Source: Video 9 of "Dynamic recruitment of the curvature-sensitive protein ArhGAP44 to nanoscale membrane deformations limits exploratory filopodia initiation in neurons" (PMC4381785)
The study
The authors use cultured primary rat hippocampal neurons to ask how the formation of exploratory filopodia, thin actin-based protrusions on dendrites, is regulated. They study ArhGAP44, a membrane-curvature-sensing protein with GAP activity towards the small GTPases Rac1 and Cdc42, and film dendrites after changing the levels of ArhGAP44 or of these GTPases.

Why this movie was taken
It is one of two example movies of neurons overexpressing wild-type human Cdc42, to be compared with control and Rac1-overexpressing neurons. The neuron was transfected at day 11 in vitro and filmed live 24 h later on a spinning disc confocal microscope. Single panel, greyscale: a stretch of dendrite with protrusions, bright on black. The caption does not say which fluorescent label is shown; it may be a marker filling the cell or tagged Cdc42. One frame every 60 s, 9 frames, clock printed from 0 to 8 min. Scale bar 2 µm.

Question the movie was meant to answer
How do the dendrite and its protrusions behave over several minutes when Cdc42 is overexpressed?

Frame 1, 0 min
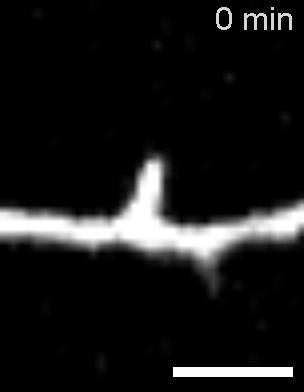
This is a stretch of dendrite from a young hippocampal neuron, about 0.6 µm thick, at a stage when dendrites normally extend and withdraw filopodia to sample nearby axons for synaptic partners. A filopodium is a tube of membrane pushed out by growing actin filaments, and its length reflects the balance between polymerisation at the tip and rearward flow and disassembly. In other work, dendritic filopodia are not simple parallel bundles: they hold branched and straight filaments of mixed polarity, with Arp2/3 along their length and myosin II at the base (PMC9998662), though how much the bundler fascin contributes is disputed (PMC13590087). GTP-loaded Cdc42 can feed such a network through N-WASP–Arp2/3 and formins, while Rac1 favours branched actin; GAPs such as ArhGAP44 switch both off. Here the neuron carries extra wild-type Cdc42, which still cycles and can be inactivated, so the test is whether a larger pool alone changes how often protrusions start, grow or retract.

At the outset the dendrite bears two clear protrusions. One is stout, roughly 1 µm long, broad-based and blunt-tipped without a distinct head, so it could be a stubby spine precursor or a thick filopodium. The other, on the opposite side, is shorter and tapers to a faint tip, as expected of a thin filopodium holding little label. The rest of the shaft is nearly smooth, with at most a tiny bump. One frame cannot say whether either protrusion is growing, shrinking or stable.

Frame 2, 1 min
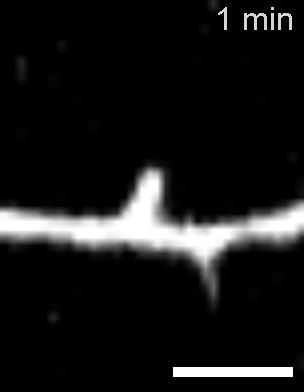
The two protrusions are adjusting their lengths independently, and in opposite directions. The thin filopodium's tip has advanced about 0.2 µm and its shaft is narrower and better defined, while the stout protrusion has shortened by nearly the same amount, keeping its broad base and blunt end. Neighbours less than 2 µm apart share the same cytoplasm and presumably the same enlarged Cdc42 pool, so local control of actin probably decides which one grows: assembly slightly outpaces rearward flow and disassembly in the thin one, and falls slightly behind in the stout one. Tilting out of the focal plane could mimic part of either change, and both are close to the optical resolution limit, so the direction needs later frames to confirm it.

A tiny nub now shows on the shaft between them, on the stout protrusion's side. It could be an initiation site or only membrane ruffling. The dendrite has produced no new full filopodium, and its shaft is otherwise steady.

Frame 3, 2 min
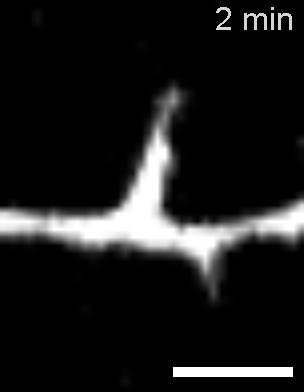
The stout protrusion has switched from slight shortening to rapid extension. Its tip advances about 1.4 µm in one minute, bringing it to roughly 2.2 µm, and it now tapers from a broad, bright base into a thin, faint distal segment. That shape suggests a filopodium pushed out from the old blunt end by a slim strand of growing actin, with too little volume or membrane to hold much label. If this is polymerisation, the net rate is about 23 nm/s, or some 8 to 9 subunits per second per filament, which actin assembly can readily supply. A process swinging into the focal plane could account for some of the gain, though the thickened base also suggests real growth.

So the earlier shortening was no lasting retraction, and a stable stubby spine precursor now looks less likely. The thin filopodium stalls or slips back about 0.1 µm, and the nub is gone, so it was probably ruffling or noise. High Cdc42 may favour such bursts, but this movie alone cannot show that.

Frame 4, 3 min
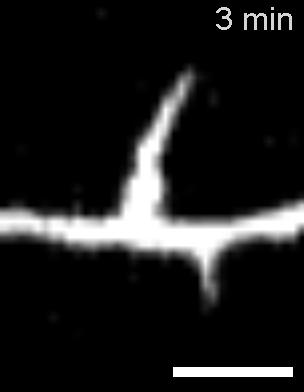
The stout-based filopodium is still extending, but much more slowly: its tip gains about 0.4 µm, reaching roughly 2.6 µm. Net growth falls from about 23 to 7 nm/s, as expected if tip assembly now only modestly exceeds rearward flow and disassembly. The faint, ragged distal segment has become a brighter, continuous narrow shaft. If the label fills the cell, cytoplasm has probably followed the new actin core outward; if it is tagged Cdc42, membrane carrying it may have done so. Better focus could also brighten it, but its persistence over two frames favours real outgrowth.

The process, nearly straight a minute ago, now bends about halfway along, where the thick proximal part meets the thinner distal part. The proximal part has become more upright and column-like, about 0.65 µm wide, while the distal part leans about 20° further over. Uneven actin forces, or drag on the tip, may be flexing it there and letting the filopodium sample a different direction.

The opposite thin filopodium advances only about 0.1–0.15 µm, within its earlier back-and-forth. No new protrusion appears, so elevated Cdc42 coincides here with elongation of an existing process.

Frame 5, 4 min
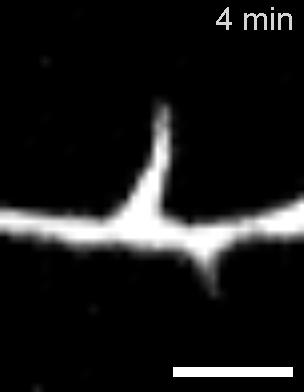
The stout-based filopodium has switched from extension to retraction. Its tip has withdrawn about 0.7 µm, leaving a process roughly 2 µm long. That is about 12 nm/s, several times faster than the mean rearward actin flow of about 138 nm/min (2.3 nm/s) measured in dendritic spines (PMC2771285). If flow is similar here, it could not explain the withdrawal alone; filament disassembly or myosin II pulling at the base probably contributes. Tilt could exaggerate the loss, since the tip has also dimmed.

The distal segment has swung about 25°, to nearly perpendicular to the dendrite, which supports the earlier idea that it flexes at the bend. The bend itself now lies closer to the shaft. The thick proximal column has narrowed from about 0.65 to 0.45 µm partway up while its foot stays about as wide, so it has become a cone. Membrane and cytoplasm may be draining from it into the dendrite as its actin retreats toward the base.

The opposite thin filopodium shortens about 0.2 µm, only slightly beyond its usual fluctuation, and dims. With no new protrusion, high Cdc42 evidently does not lock this filopodium into growth; the wild-type protein can still be inactivated.

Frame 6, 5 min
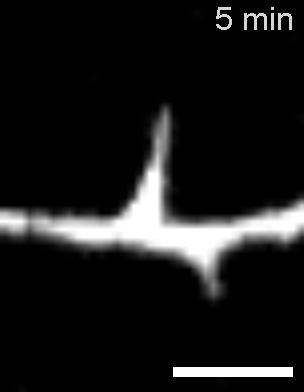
The stout-based filopodium has nearly stopped retracting. Its tip slips back less than 0.1 µm, within measurement error, after losing 0.7 µm in the previous minute, so tip assembly and rearward flow with disassembly are probably close to balance again. Its direction also holds, so the pivoting has paused.

The filopodium is still being remodelled at this near-constant length: the distal segment has dimmed and become pointed, while the proximal cone stays broad and bright. The distal tube may be thinning as cytoplasm or membrane moves back, leaving a slender actin core, although a slight tilt out of focus would also dim it. The cone's persistence fits a wider actin network at the base, perhaps branched, but actin itself is not shown.

The opposite thin filopodium keeps its length, with a faint swelling at its tip. That could be membrane or label gathering there or a tip curling toward the viewer; it is too small and brief to call a spine head. No new protrusion starts.

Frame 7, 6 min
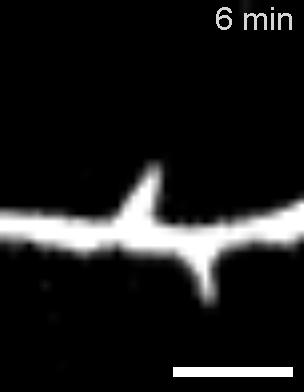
The stout-based filopodium has resumed fast retraction and lost its thin distal segment. Its tip withdraws about 0.9 µm, leaving a blunt process of about 1 µm, close to its length at the start. The last minute was therefore a pause rather than a lasting balance. The average rate, about 15 nm/s, again exceeds the mean rearward flow reported for dendritic spines, so the segment's filaments were probably also disassembling or being pulled in by contraction at the base. Tilt or bending out of focus could hide part of the distal segment, but the whole dendrite is brighter now, so a general focus loss is unlikely.

What remains roughly matches the former proximal cone, slightly narrower, so the base outlasts the slender extension. A denser or more stable actin network there would explain this and could support another outgrowth, though actin is not shown.

The opposite filopodium keeps its length within error, and its tip swelling no longer stands out, weakening any spine-head reading. It too is brighter, but along with the entire shaft, so this says nothing special about that process. Retraction again appears locally controlled, despite the dendrite's elevated Cdc42.

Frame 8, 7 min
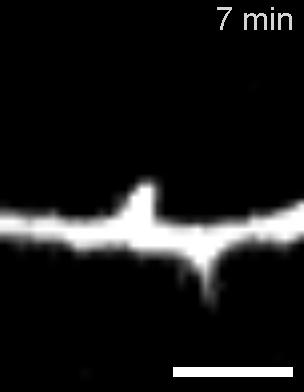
The stout-based filopodium keeps retracting, but more slowly: its tip withdraws about 0.3 µm, roughly 5 nm/s against 15 in the previous minute. At about 0.7 µm, it is now shorter than at the start. Shortening has therefore reached the cone that outlasted the slender extension, so that base is not a fixed platform. Its tip is blunter and brighter although the dendrite as a whole is dimmer, as expected if membrane and cytoplasm gather into a shorter, wider volume. The slowing could mean that little actin remains to pull back, or that a wider basal network resists collapse.

The opposite filopodium holds its length within error. Its shaft looks thinner and dimmer, but the whole dendrite has dimmed since the last minute, so a change of focus or display explains at least part of this and no movement of material need be inferred. A faint wisp about 0.4 µm long appears beside its base. It is no brighter than isolated background specks in other frames, though its contact with the dendrite leaves a starting side filopodium possible; the earlier nub vanished within a minute, so it needs to persist before it counts as initiation.

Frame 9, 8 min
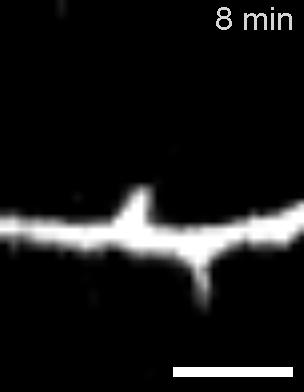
The stout-based filopodium has almost stopped retracting. Its tip loses less than 0.1 µm relative to the dendrite, within measurement error, leaving a stub of about 0.6–0.7 µm. Its top is narrower and dimmer than a minute ago, so the earlier gathering of label at the tip did not last. The remaining basal actin may resist further collapse, but the 5 min pause was followed by fast retraction, so this one may not last either.

The opposite filopodium keeps its length while its shaft brightens and widens slightly. Its tip and base, and the stub too, lie about 0.1 µm further along the dendrite in the same direction, so the whole segment has shifted and the filopodium has not measurably swung. The wisp is gone, so it was not a lasting initiation; it may have been brief ruffling, noise, or have merged with this shaft.

Over 8 min, one process completed a cycle of outgrowth and withdrawal while its neighbour persisted, and no new filopodium became established. Extra wild-type Cdc42 thus permits large, reversible, locally controlled length changes here; whether it promotes them needs the control and Rac1 neurons.

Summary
Dendritic filopodia lengthen when actin assembly at the tip outpaces rearward flow and disassembly, and shorten when it falls behind; active Cdc42 is known to promote that assembly. In this Cdc42-overexpressing dendrite, one process completed a cycle of outgrowth and withdrawal. It began about 1 µm long and blunt, shortened slightly at 1 min, then shot out a faint distal segment to about 2.2 µm at 2 min and about 2.6 µm, bent midway, at 3 min. It withdrew to about 2 µm at 4 min while its distal part swung upright and its proximal column narrowed to a cone, paused at 5 min, and fell to about 1 µm at 6 min as the slender segment disappeared. The remaining cone shortened at 7 min and nearly stopped at 8 min, as a 0.6–0.7 µm stub. A thinner filopodium on the opposite side persisted near 0.7–0.9 µm; some of its brightness changes, at 6 and 7 min, were shared by the whole dendrite. The shaft stayed largely steady. A nub at 1 min and a wisp at 7 min, both near the noise, were gone in the next frame.

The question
Partly answered. With extra wild-type Cdc42, this dendrite kept a stable shaft and bore one highly motile process, which gained about 1.6–1.8 µm in two minutes (1–3 min) and lost about 2 µm over the next five (3–8 min). Its neighbour changed little, and no new filopodium became established. Raised Cdc42 therefore allows fast growth without preventing retraction. The study's companion movies give context: in the other Cdc42 example a new filopodium is about 3 µm long at 6 min and near 5 µm at 8 min, the first Rac1 example shows mostly short, broad, brief protrusions, and a control protrusion chosen as stable stays near 1.6–1.9 µm for 43 min. These fit a tendency toward long filopodia with Cdc42, but they are selected examples, so whether Cdc42 changes initiation, motility or lifetime needs counts across many neurons. The unidentified label and possible tilt also limit the mechanism.

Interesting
1. The process seems to have two parts: a broad base and a slender distal segment that flexes above it (3–4 min). The base outlasts the segment (6 min). Because Arp2/3 is reported along the whole length of dendritic filopodia and myosin II at their base (PMC9998662), the two parts may differ in network density or contractility rather than being branched actin below a tight bundle. The shape is fairly certain, the actin arrangement a guess. Imaging Arp2/3, myosin II and fascin, or electron microscopy of the same process, would test it.

2. Retraction comes in steps: fast, paused (5 min), fast, then slowing. The fast steps, about 12–15 nm/s, exceed the mean rearward flow of about 2.3 nm/s measured in dendritic spines (PMC2771285), so disassembly or contraction may dominate; in the pause, assembly might restart or adhesion hold the tip. Confidence is low to moderate, since one-minute sampling and tilt could distort the rates. Fast z-stacks with actin speckles would separate assembly from rearward flow; a substrate or axon marker would show contacts.

3. Two processes only about 1 µm apart along the shaft behave independently. Cdc42 activity, or its inactivation by GAPs such as ArhGAP44, may be restricted to each one. The difference is clear but rests on a single pair. A Cdc42 FRET sensor with local photoactivation would test it.

